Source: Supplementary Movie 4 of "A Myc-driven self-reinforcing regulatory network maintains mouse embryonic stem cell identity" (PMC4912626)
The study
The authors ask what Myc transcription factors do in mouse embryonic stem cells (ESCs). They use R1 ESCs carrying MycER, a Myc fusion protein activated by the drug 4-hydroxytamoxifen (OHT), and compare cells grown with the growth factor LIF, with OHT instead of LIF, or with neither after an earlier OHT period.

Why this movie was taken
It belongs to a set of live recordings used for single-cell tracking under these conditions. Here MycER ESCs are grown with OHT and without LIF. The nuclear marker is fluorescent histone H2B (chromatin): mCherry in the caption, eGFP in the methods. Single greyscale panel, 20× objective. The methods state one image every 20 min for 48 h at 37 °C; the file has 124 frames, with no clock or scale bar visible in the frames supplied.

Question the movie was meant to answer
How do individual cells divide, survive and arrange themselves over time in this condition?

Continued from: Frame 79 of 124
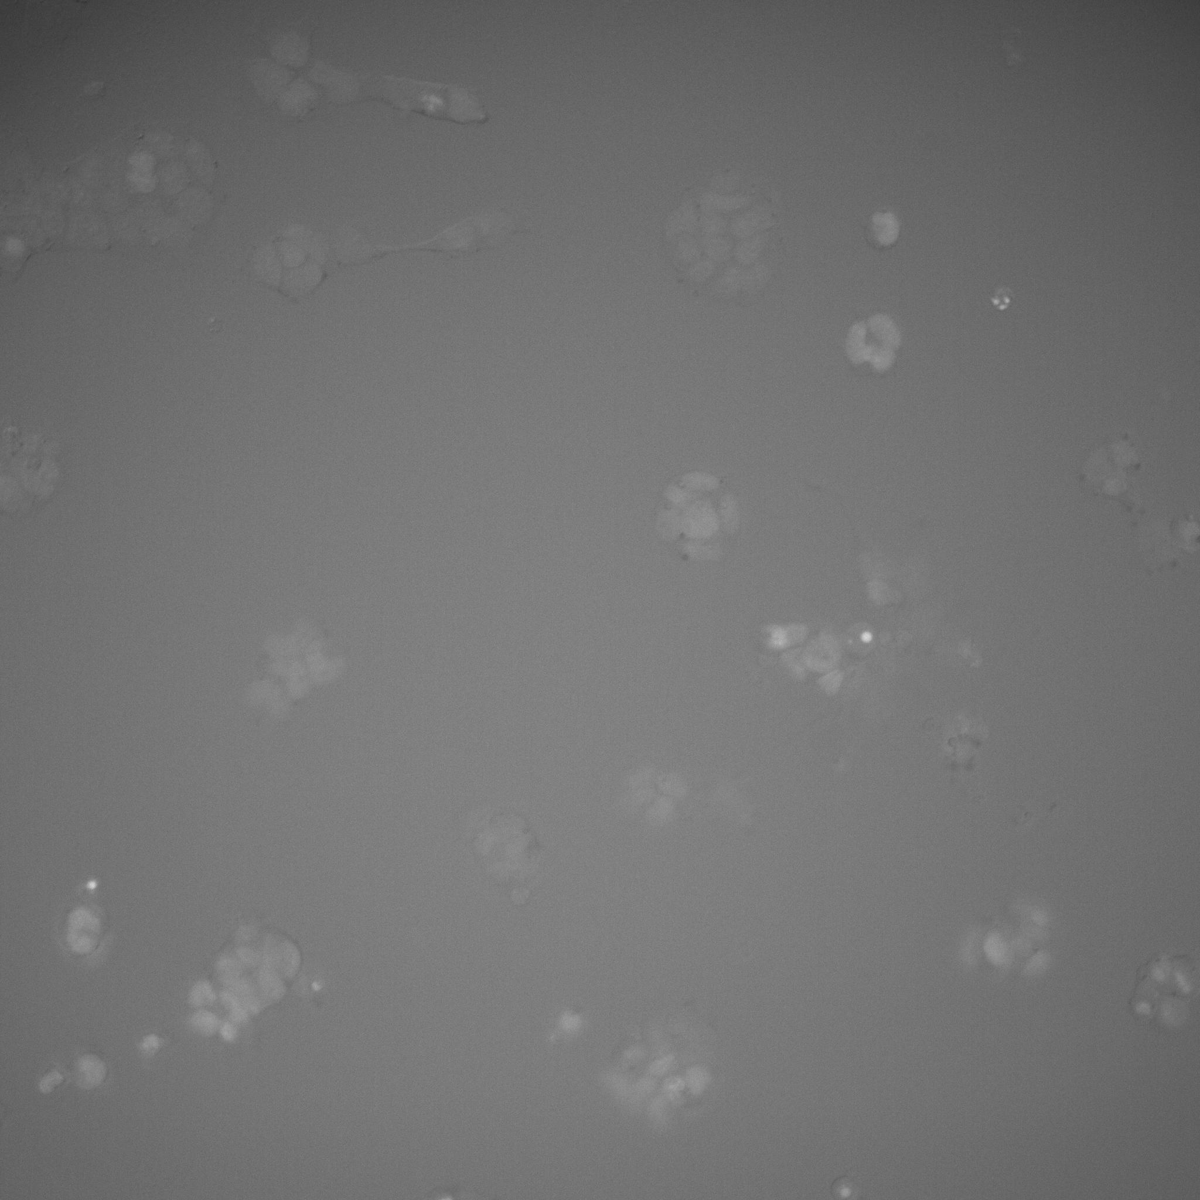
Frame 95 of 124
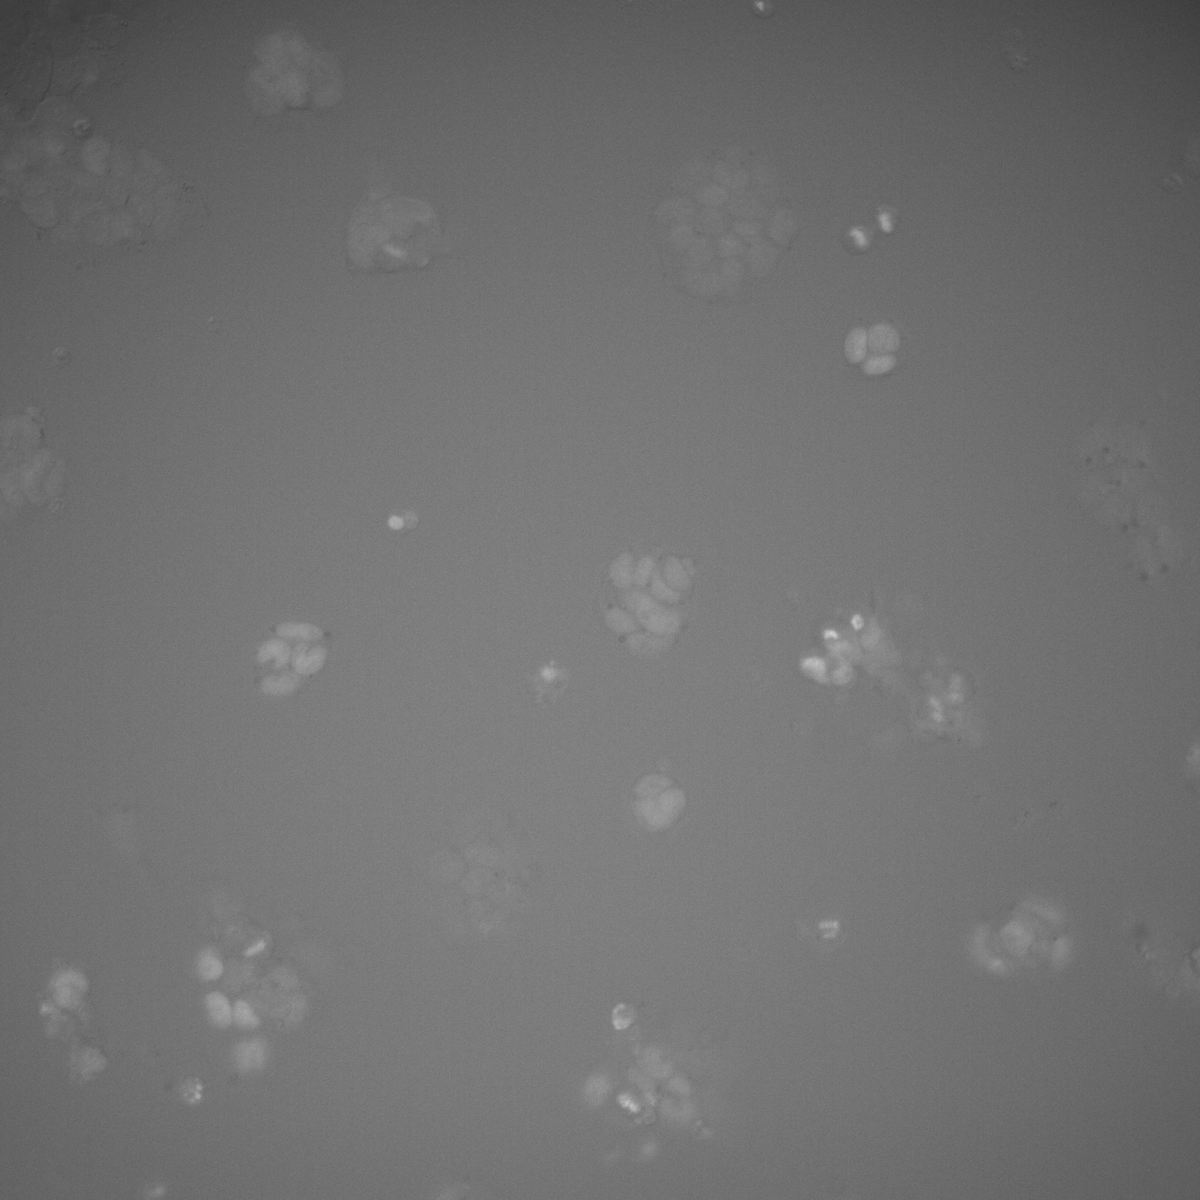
The MycER cells that had stretched out are drawing back into their clusters, which favours reversible migration and adhesion over stable differentiation. One shortened and joined its cluster within one to three hours; the resulting compact mass now holds a metaphase plate, so the group is still cycling. The other took longer. It held a compact bar of chromatin for more than two hours while still stretched, longer than the condensed phase of about 60 to 100 minutes measured in an isolated cell, so it was probably delayed in metaphase before it drew in.

Division continues in isolated cells too. The bright cell left apart after its family's earlier division stayed smooth until an hour ago, formed a single metaphase plate, and is now in late anaphase or telophase, with two compact chromatin bars already well apart. It divides nearly 16 h after its own birth. The neighbouring group from the same family, now showing three nuclei, has no clear mitosis in these five hours.

Shape also varies: a lobed cluster of four nuclei tightened into a rounded group, while the merged colony with bright and dim H2B cells loosened into separate lobes as another plate formed. Beaded cells still appear, and an isolated one has vanished, so loss continues despite active MycER.

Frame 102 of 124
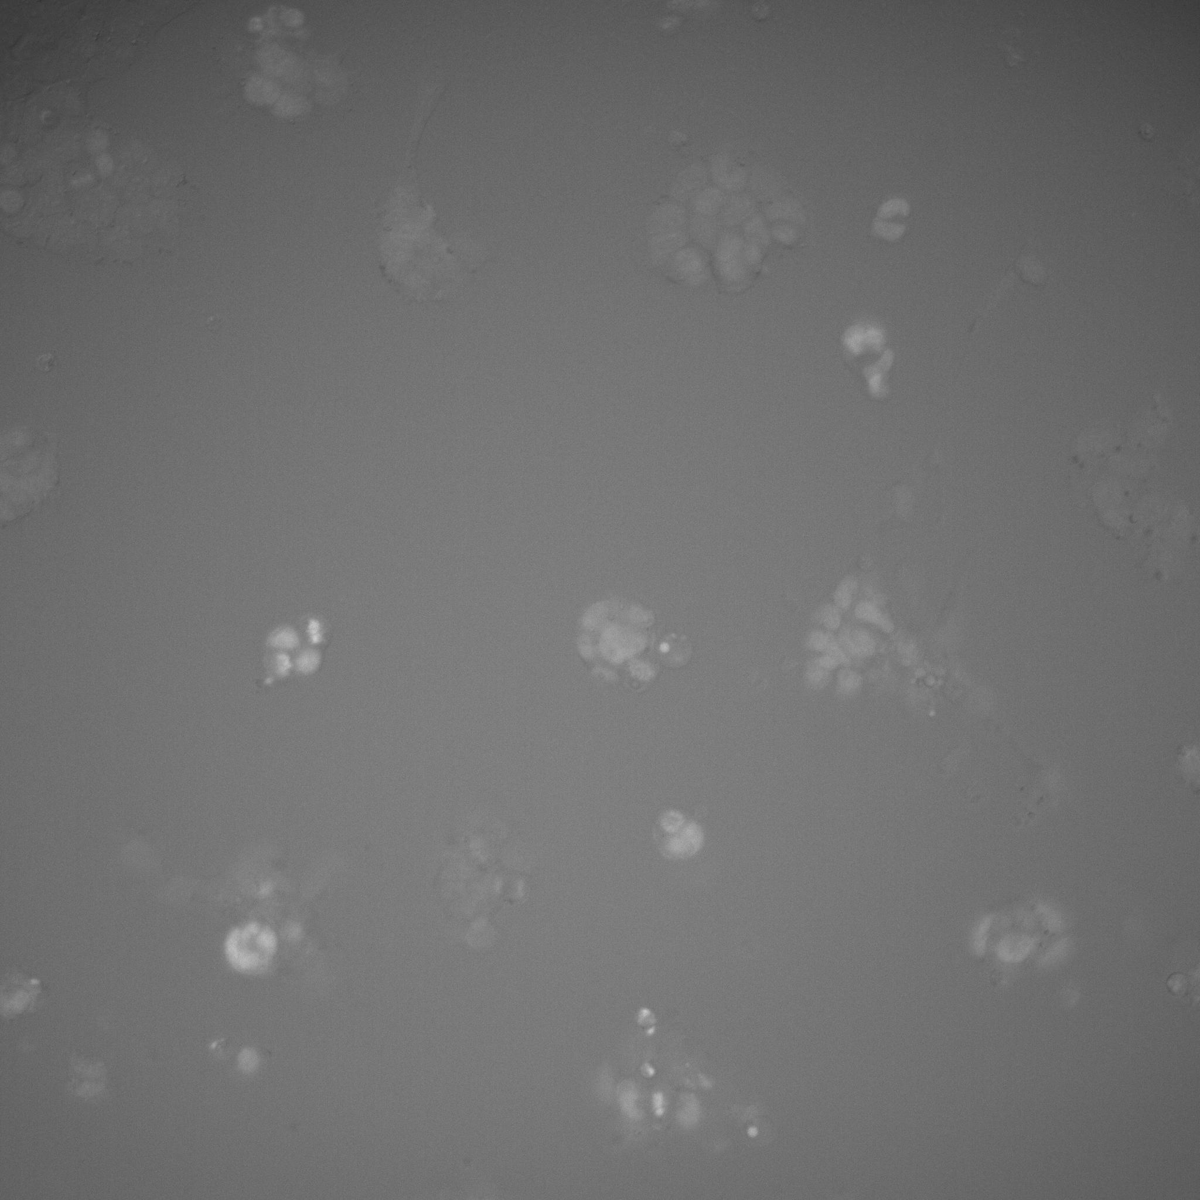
The MycER cells are going through a burst of divisions within colonies, and the timing suggests that related cells share a cycle phase. In the loosened merged colony, bright H2B cells at the edge went from one metaphase plate to four within 20 minutes, so they are probably a clone. Within about an hour they had drawn into one compact mass, now a rounded ring of nuclei, probably as daughters flattened and re-adhered.

The isolated telophase gave two apposed nuclei. Its three-nucleus neighbour, from the same family, formed its first metaphase plate 20 minutes after that anaphase, a second within another 20 minutes and a third just over an hour later. Cousins thus divided within about two hours of each other after some 16 h, although the isolated one had no contact, which favours inherited timing over signalling by touch. The separate four-nucleus cluster also ended its quiet spell: two nuclei condensed within 40 minutes, plates are still present, and it is now more open. A low-H2B colony shows two parallel bars, consistent with anaphase, so dim cells also divide.

The central cluster loosened around a plate, then rounded up; a cell with one dense chromatin dot now lies outside, probably apoptotic. The compact mass that had absorbed a stretched cell has lost its smooth outline and extends a long, thin process, so compaction there was temporary.

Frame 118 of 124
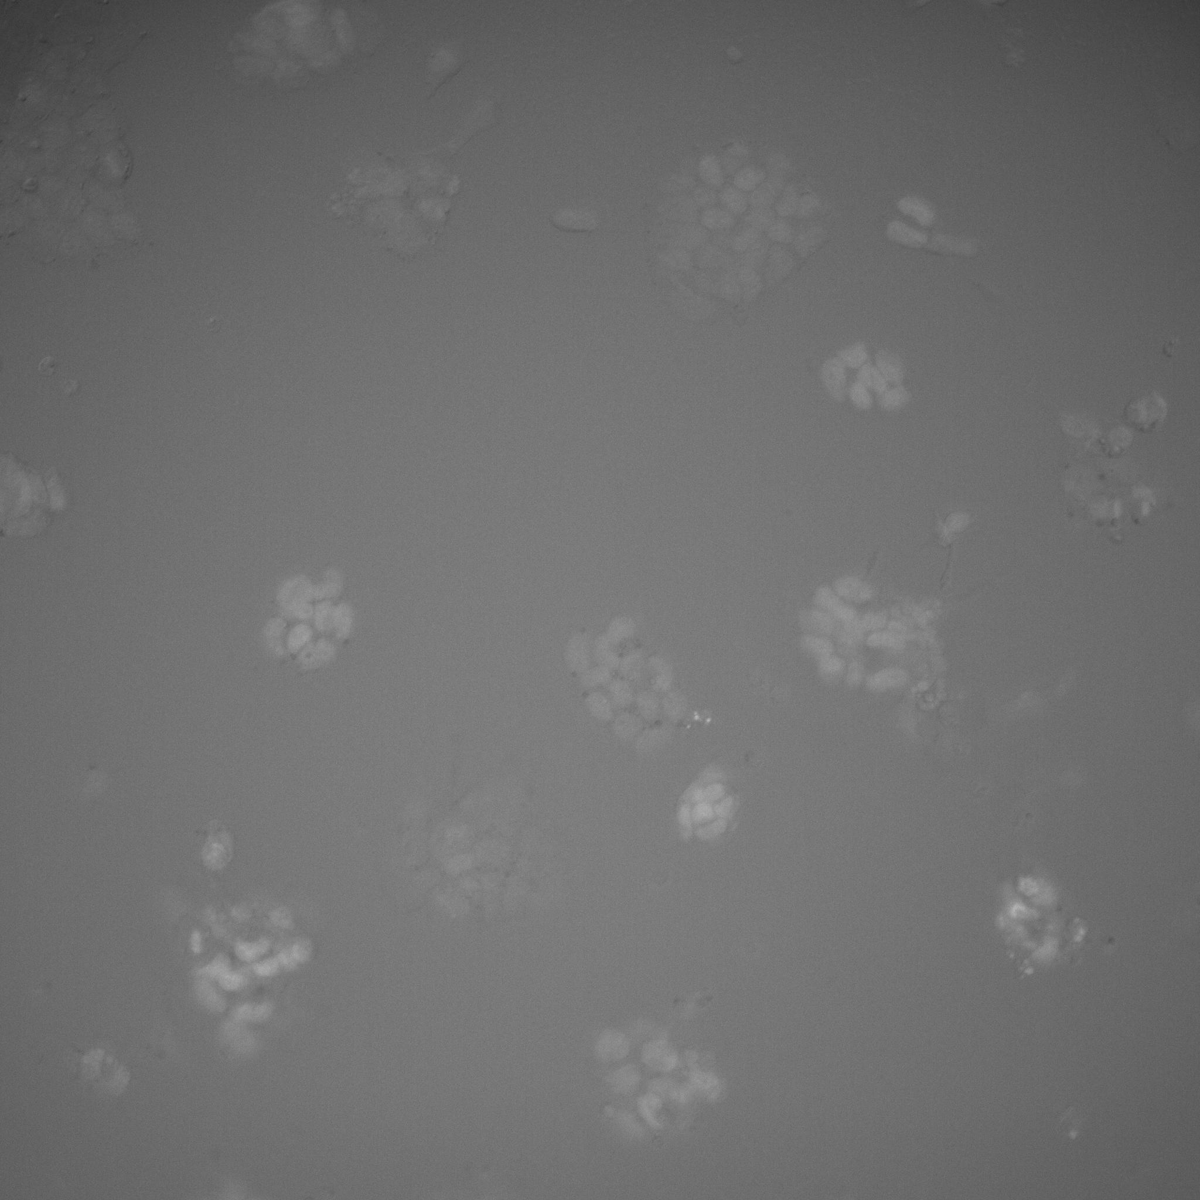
The MycER colonies are turning the recent burst of mitoses into larger groups of interphase cells, about 39 h in. The four-nucleus cluster kept condensed plates for about an hour after the last note, then held smooth nuclei and now has about eight, so most or all of its members divided in one round spread over about three hours. The three-nucleus group has likewise doubled to about six. The apposed pair beside it has not divided again. The bright ring within the merged colony reopened among its dim neighbours, so that compaction was temporary too.

Cells also leave clusters. From the loosened colony that had sent out a process, one cell moved outward, stayed linked by a long, thin tether for about three hours, and then detached within 20 minutes. Retraction was therefore not the rule; weaker adhesion or early differentiation without LIF could explain this, since LIF withdrawal increases ESC spreading in other work (PMC3898852).

Death continues at colony edges. A round cell against the central cluster held bright chromatin spots, then became small fragments within an hour, consistent with apoptosis. The cluster remained multicellular. A small cluster near the field edge formed a metaphase plate while fragments gathered around it.

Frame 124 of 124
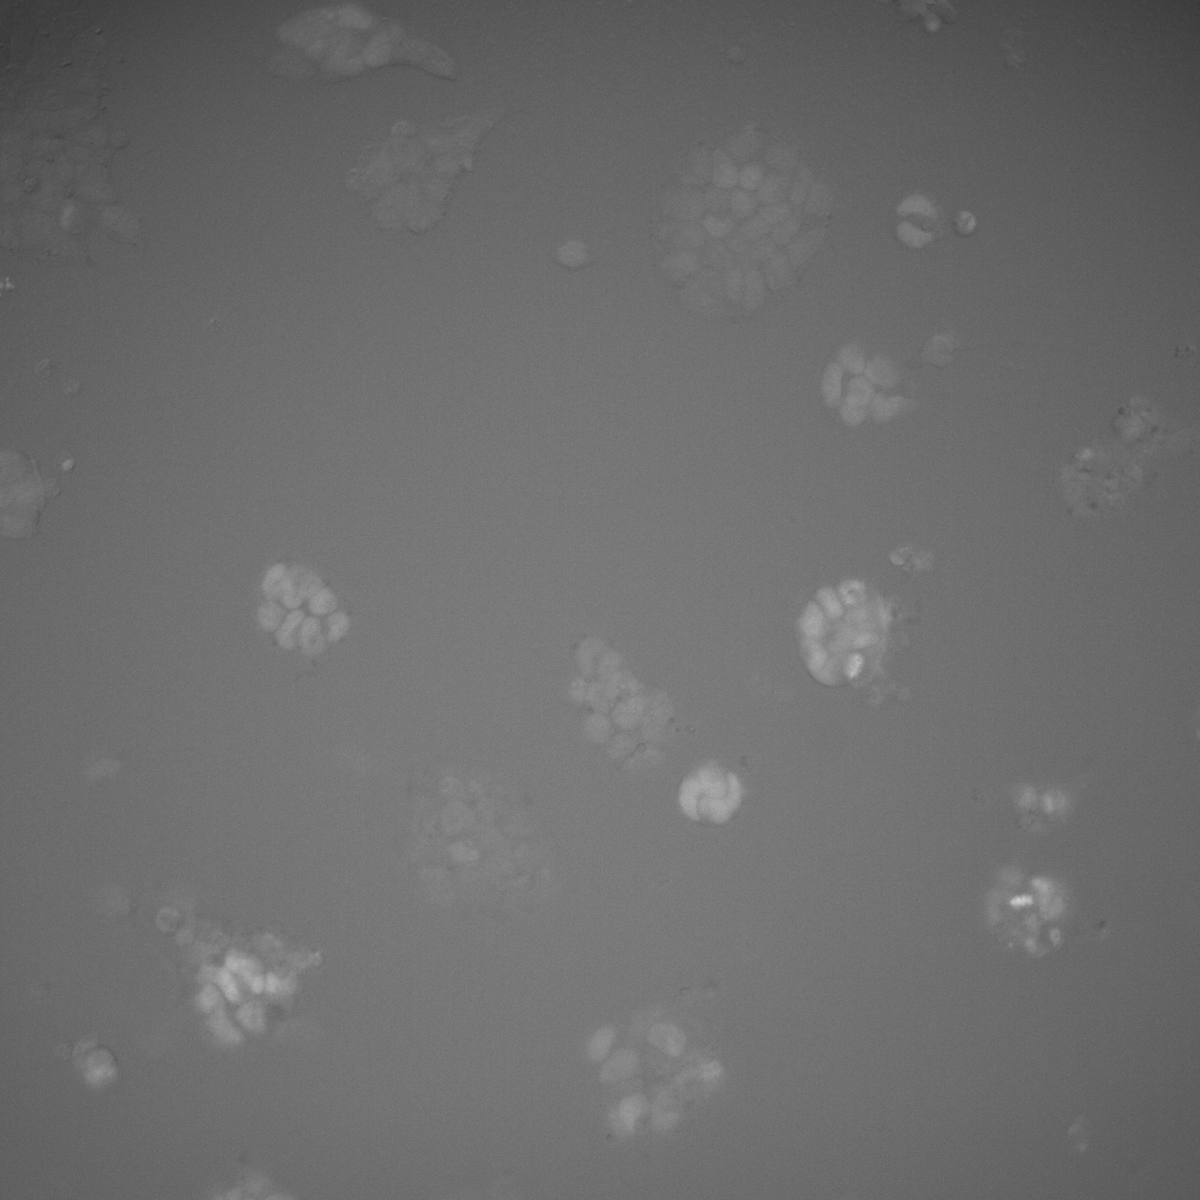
The MycER cells are still dividing at the end, about 41 h in, while their contacts remain quickly reversible. The colony of bright and dim H2B cells, loose until shortly before, drew into a rounded mass within 20 minutes as a metaphase plate formed at its edge. The small bright cluster also compacted, without a clear plate, so adhesion and cortical tension probably act partly independently of mitosis.

The cluster surrounded by fragments showed condensed chromatin, lost a clear plate, then formed one again within about an hour, so its cells probably divide in sequence despite the debris. Nearby, a small group, probably shed by the rounded colony, shows a plate resolving into two chromatin masses, consistent with anaphase.

The cell that detached from the loosened colony has not rejoined it: it rounded up and remains alone, while a second cell is still stretched out from the same colony. Another elongated cell, beside the apposed pair, shrank within 20 minutes into a small round body with uneven, bright chromatin. This is probably apoptosis, though mitotic rounding is not excluded.

Cycling without LIF thus persisted alongside death; attributing it to MycER needs the no-OHT comparison.

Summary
OHT-activated MycER is expected to pair with Max and drive growth and division genes without LIF. Here the cells kept cycling and built colonies for about 41 h, although some died throughout. Mostly single cells at the start had formed pairs and small clusters by about 11 h, some of them by contact between neighbours. By about 15 h, compact groups were merging into one rounded mass, and cells inside it still divided. Cycles that could be followed from one division to the next lasted about 12 to 16 h, assuming one image every 20 minutes. One mother divided at about 8.5 h; her daughters parted, rejoined and divided together at 21 h. After a quiet spell, those four cells divided between about 32 and 35 h, giving about eight nuclei by 39 h. Colonies repeatedly loosened and compacted, probably as mitotic rounding, E-cadherin adhesion and cortical tension changed. Some stretched cells rejoined clusters; one detached and stayed apart. Beaded or fragmented chromatin, consistent with apoptosis, appeared in isolated cells, in new daughters and beside colonies. Metaphase plates were still forming at the end.

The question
The movie answers this partly. Division is clear: chromatin passes from plates to daughter nuclei (frames 1–17, 63–79), and mitoses continue in frames 102 and 124. Arrangement is also clear: single cells in frame 1 become pairs and clusters by frame 33 and multicellular colonies by frames 79–124, through division and merging (frames 33–47, 63–79). Survival is only partly answered: beaded nuclei show likely deaths (frames 17, 47, 79, 118), but focus loss, drifting and merging prevent complete lineages or a death rate. The companion recordings at passage 9 caution against crediting OHT alone: Myc-derived cells with neither LIF nor OHT also divide and form colonies. Area covered by labelled cells rose roughly 3.5-fold here, 4-fold with neither and 8-fold in LIF. These are single fields and area is not cell number, so they rank no growth rates. H2B cannot report pluripotency.

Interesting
First, related cells divided close together. Sisters condensed about 20 minutes apart (frames 45–46, 62–63), and one family's four cells, born near frame 48, all divided between frames 95 and 102 although one was isolated. That favours inherited cycle length over contact, as correlated sister cycles do in other work (PMC6541595, PMC5833898). Yet a bright and a dim cell that had just met also divided within 40 minutes, perhaps by chance. Lineage tracking with a FUCCI cycle reporter, comparing sisters with unrelated touching cells, would separate these.

Second, colonies loosened and compacted within 20–60 minutes, sometimes without visible mitosis. Cortical tension may therefore switch faster than cell number changes. I am confident of the shape changes, not the mechanism; imaging E-cadherin and myosin, with brief ROCK inhibition, would test it.

Third, several dim-H2B colonies became broad and flat, whereas many bright ones stayed compact (frames 102, 124). The two dim colonies measured were already dim when small, so loss of reporter during spreading is not supported; founders may have differed from the start, or H2B level may affect behaviour. I am unsure, because thickness and focus also alter brightness, and some colonies are mixed. Endpoint Nanog and Oct4 staining, with confocal H2B measurement, would help.

